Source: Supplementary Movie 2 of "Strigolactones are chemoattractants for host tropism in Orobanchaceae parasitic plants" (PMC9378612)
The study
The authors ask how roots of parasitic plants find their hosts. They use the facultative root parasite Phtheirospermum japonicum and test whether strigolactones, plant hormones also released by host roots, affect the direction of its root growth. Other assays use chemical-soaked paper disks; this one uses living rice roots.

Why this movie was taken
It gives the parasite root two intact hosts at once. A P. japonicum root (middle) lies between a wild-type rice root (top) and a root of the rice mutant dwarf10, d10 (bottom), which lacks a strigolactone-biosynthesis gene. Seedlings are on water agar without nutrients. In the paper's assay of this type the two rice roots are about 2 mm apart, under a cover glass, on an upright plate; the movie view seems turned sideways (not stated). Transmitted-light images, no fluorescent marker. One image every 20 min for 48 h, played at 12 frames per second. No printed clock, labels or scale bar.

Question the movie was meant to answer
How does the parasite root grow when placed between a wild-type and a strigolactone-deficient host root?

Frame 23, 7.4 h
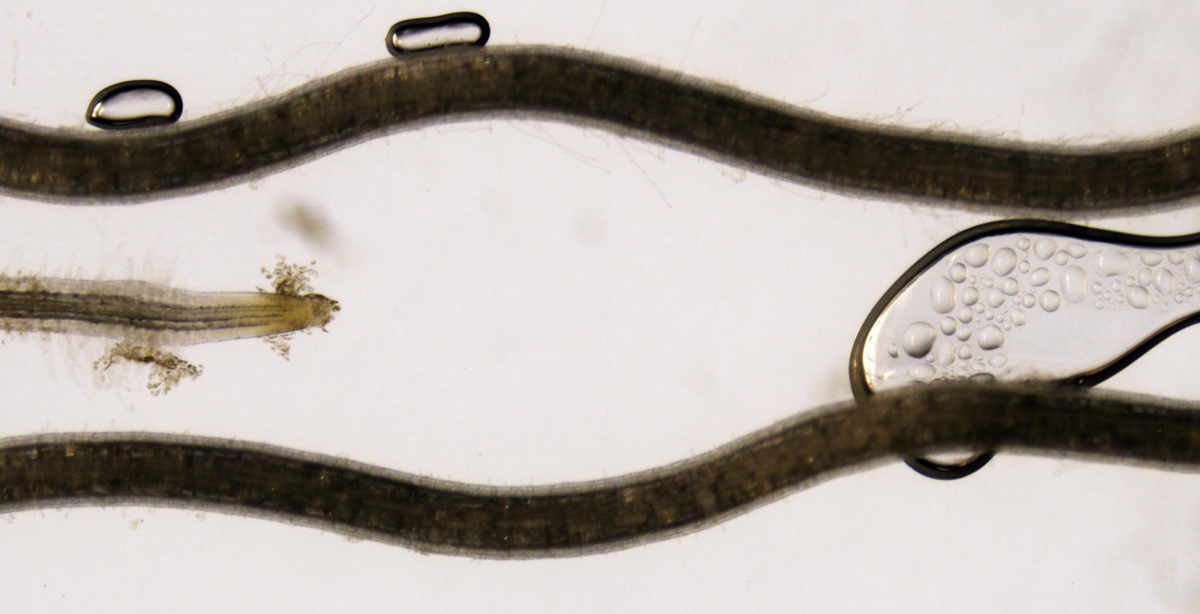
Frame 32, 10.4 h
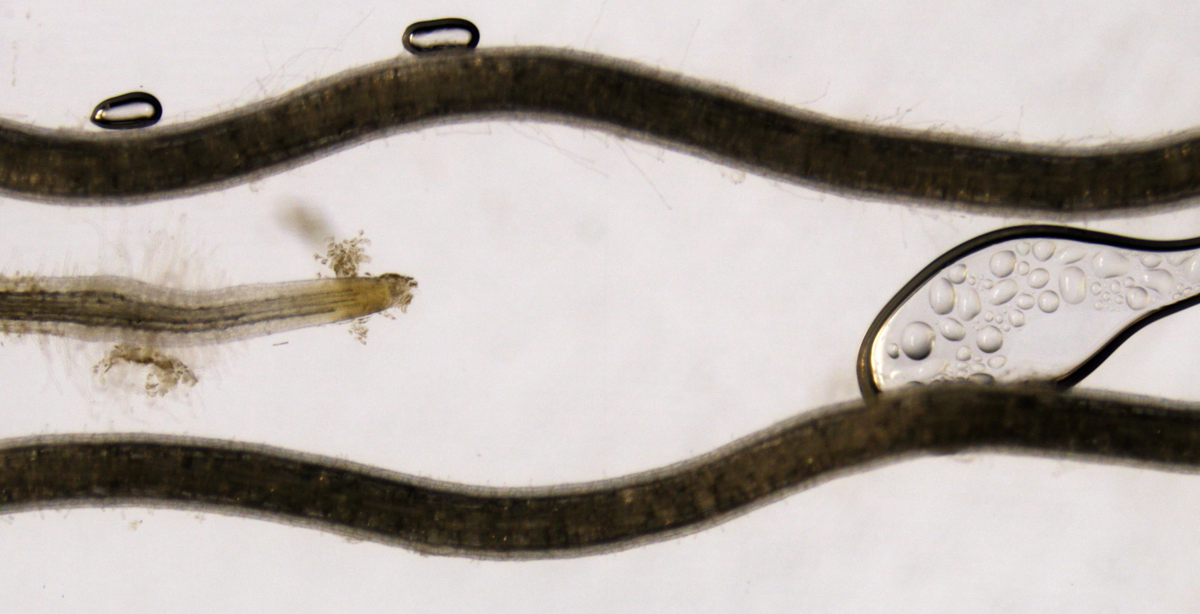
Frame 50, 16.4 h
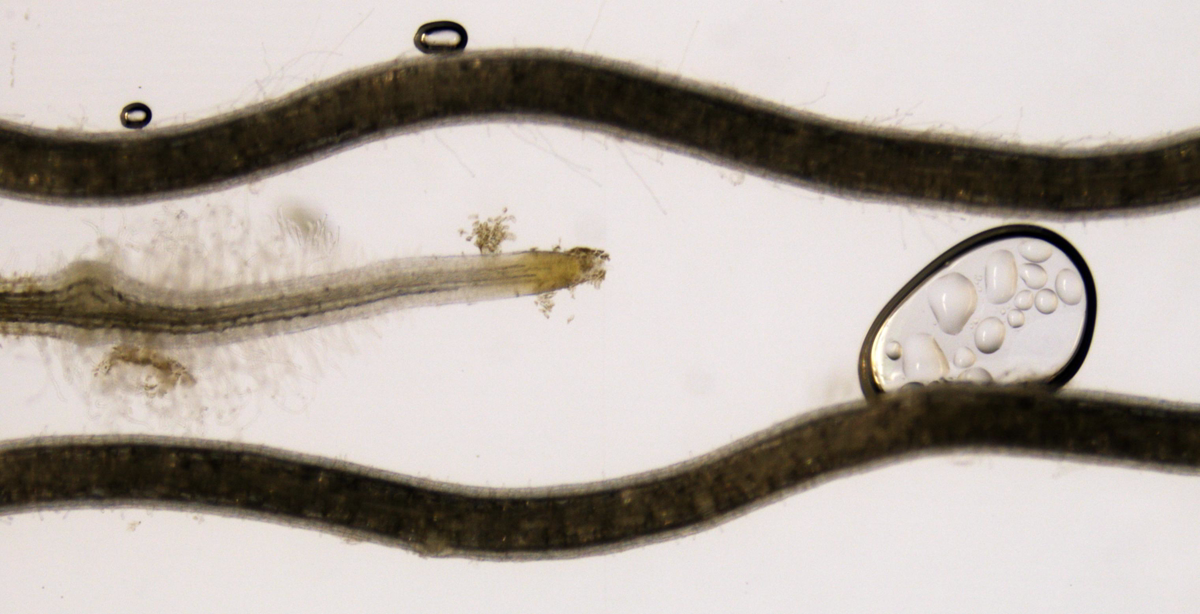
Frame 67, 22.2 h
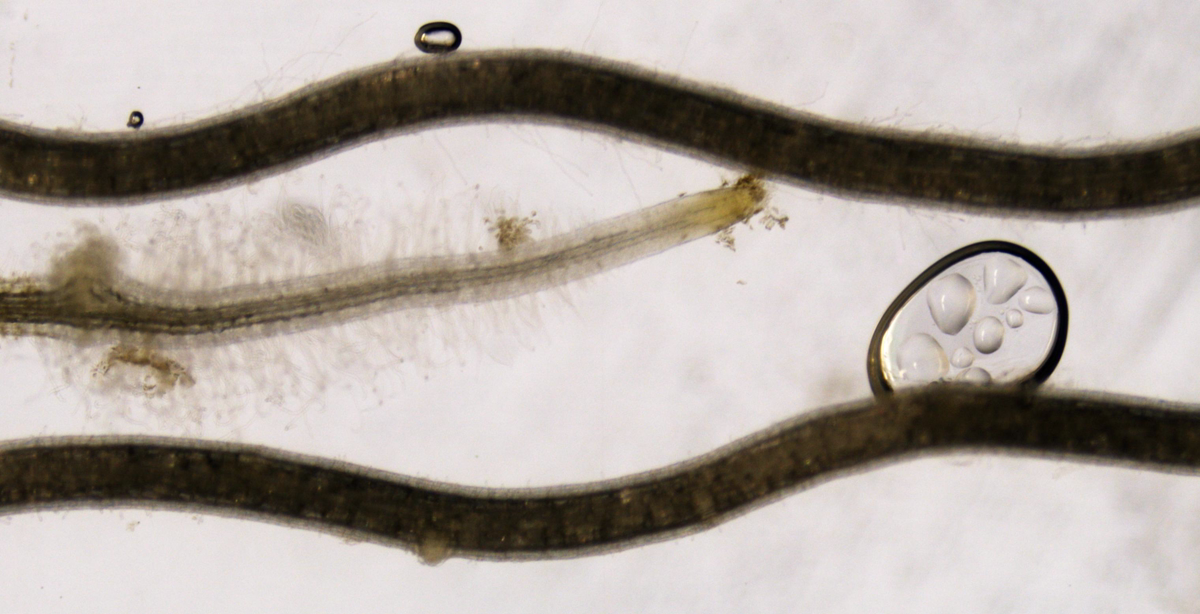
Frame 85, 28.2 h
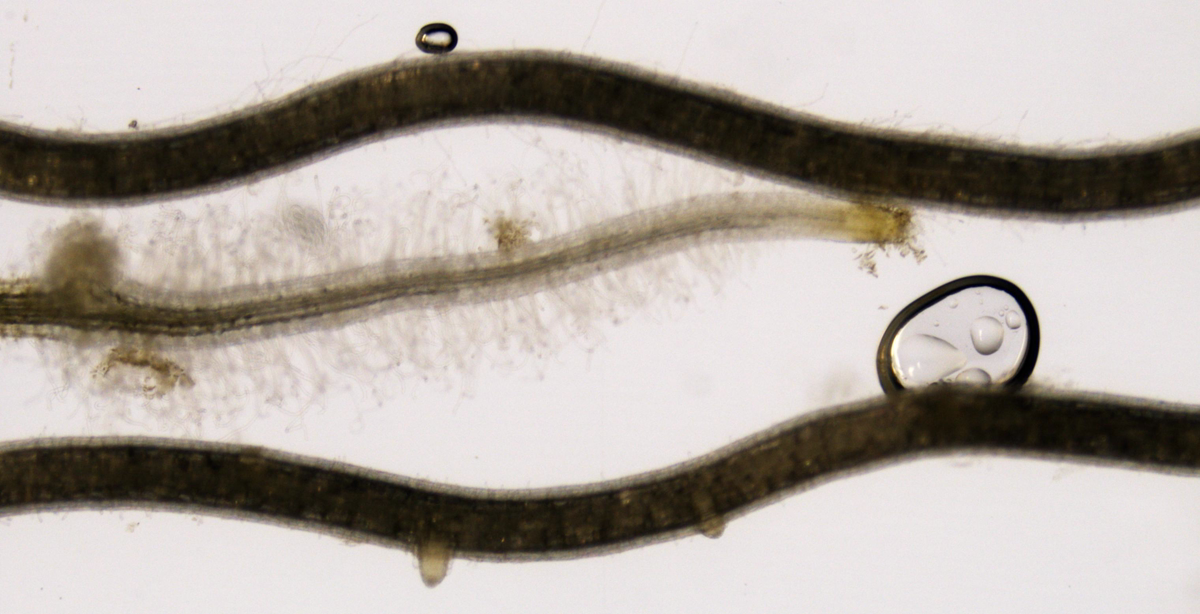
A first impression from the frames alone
A probable prehaustorium forms on the wild-type-facing side only, before any visible contact. Seen: a dome rises between about 10 and 16 h while a wide gap separates it from the rice root. It then grows a dense hair coat, and the hairs reach the wild type at about 28-31 h. No matching dome forms on the d10-facing flank, although the parasite is nearly midway between hosts at that level. Known: haustorium-inducing factors are mainly quinones and phenolics, and strigolactones are not the classical inducers. Inference: the side of organ formation may read a host gradient, so either d10 releases less inducer or the steering signal also biases haustorium placement. The dome appears over the same hours as the first bend, which raises the question of a shared internal asymmetry such as auxin. One dome could also choose a side by chance.

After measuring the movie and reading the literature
Parasite's host-grabbing organ forms facing wild-type rice root
In one filmed parasitic plant root lying between a normal and a strigolactone-deficient rice root, a single hairy attachment organ formed facing the nearer, normal root, after the parasite had first swollen on both sides and while its fine hairs probably already reached that host; why that side was chosen is untested.

The cause cannot be tested here: there is one filmed root, host genotype and distance are confounded, and there is no control with two identical hosts or none. What follows is a description and a ranked guess.

Parasitic roots of this family make a prehaustorium, a hairy dome that later invades the host. The first reader saw one form facing wild-type rice and none facing the d10 mutant, apparently before contact.

The dome is real and one-sided in this root (1 of 1 domes). It stands out from about 11-13 h at x about 85-95 px, the stele bulges into it, and a dense hair coat follows. Optical density outside that flank rises from 0.017 to 0.445, against 0.074 on the d10 flank. Drift is too small to matter.

Three details change its meaning. First, it does not begin one-sided: at 12.3 h the flank edges had moved 13.5 px toward the wild type and 11.7 px toward d10; only then did the d10 flank stall. Second, it is not clearly contact-free. By eye, a fine hair from the dome's edge overlaps the wild-type root by about 7-8 h. Against this, the automatic detector missed the hair in 3 of 11 frames and gave false peaks on the d10 side, where hairs may have arrived by 8-9 h rather than my by-eye 10-12 h. Other hairs reached hosts without domes, so contact is not sufficient. Third, the root was not midway: 85 px to the wild type, 107 px to d10.

The strigolactone-analogue movie, one root with no host, bends strongly and makes no dome in 18 h; this is a weak negative.

The source paper's passages report only growth direction. Yet Fig. 1p shows a second root with two hairy bumps facing the wild type at 2 days, absent at 1 day and unmentioned. The upper bump is on the inner side of the bend, against a convex-side rule borrowed from lateral roots. That root too lay nearer the wild type, and a faint patch toward d10 cannot be classed. Two of two roots is compatible with chance, one in four.

Nearest in print, P. japonicum placed on a single host forms host-facing divisions and a dome after radial cortical enlargement (PMC6078332); Triphysaria can start haustoria without touching. What is left as new is one two-host case with two-flank swelling before side choice. Two likely relevant papers could not be opened.

Verdict: an ordinary prehaustorium, its side most likely set by the nearer host (about 60%, inferred). The genotype reading is open at 12-15%. Scoring dome side against genotype and distance in the paper's swapped-position images would decide it.

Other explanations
(a) Genotype-dependent signal: d10 releases less inducer, or strigolactone sensing biases placement; about 15%, untested. For: 2 of 2 roots seen (movie, Fig. 1p) carry their clear domes on the WT side. Against: WT is also the nearer host in both; two of two has a one-in-four chance at random; the figure is a selected example; the host-free YLG disk gave 0 domes in 1 root over 18 h, a short and weak negative.
(b) Curvature or a shared auxin asymmetry; about 10%, untested. For: the dome sits on the outer shoulder of the small early dip toward d10 (the edge trace in a check is noisy), and lateral roots favour convex sides (PMC4762386). Against: by eye the upper bump in Fig. 1p is on the inner side of the bend; the strongly bent Movie 1 root made none.
(c) Chance side; about 12%. For: 1 root, 1 dome, two-sided first swelling. Against: only the weak agreement of Fig. 1p.
(d) Lateral root primordium or optical artefact; about 3%. Against: dense local hair coat, stele bulging into the dome, no elongation into a root by 48 h; no sections exist here.

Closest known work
Nearest: PMC6078332 (passages read), P. japonicum haustoria; same - radial cortical enlargement first, divisions at 12 h and a dome at 40 h facing the host; differs - one Arabidopsis host placed in contact. Left as new: a single filmed two-host case in which both flanks swell before one side, facing the nearer WT host, makes the dome.
PMC7573212 (passages read): Triphysaria haustoria sometimes form without touching the host; other genus, no side choice.
PMC6726735 (passages read): review; prehaustoria with hairs precede attachment, YUC3 in epidermis at the site; no two-host choice in passages read.
PMC9142502 (passages read): P. japonicum prehaustoria form with DMBQ and no host; no positional data in passages read.
PMC11697714 (passages read): GR24 induces haustorium-like structures in Castilleja; seeds germinated in uniform GR24, other genus.
PMC4762386 (passages read): lateral roots on convex sides of bends in Arabidopsis; a rival principle only.
PMC4775136 and PMC4981127 (haustorial hairs; YUC3 - identified from memory or citation) could not be opened, so they may already report the two-flank start or the side rule.

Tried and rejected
Drift or splice artefact: small drift, no duplicates. Lateral root: disfavoured by hair coat and shape. Contact-free induction: not supportable once faint hairs were contrast-stretched, though contact is not proven either. Hidden d10-side dome: that flank swells about 15 px then stops; debris lies against it from x about 95 on and could hide a tiny bump. Automatic hair timing: unreliable on the d10 side (host hairs, false peaks, edge drift) and missing 3 of 11 frames on the WT side, so order of contact rests on eye judgement. Automatic tip tracking fails after about 15 h as the tip merges with debris and host. Strict convex-side rule: contradicted by the upper bump in Fig. 1p. A later brown patch at x about 850-880 from about 41 h lies where the parasite already abuts WT, so says nothing about choice at a distance. The first hair-contact script gave no output.

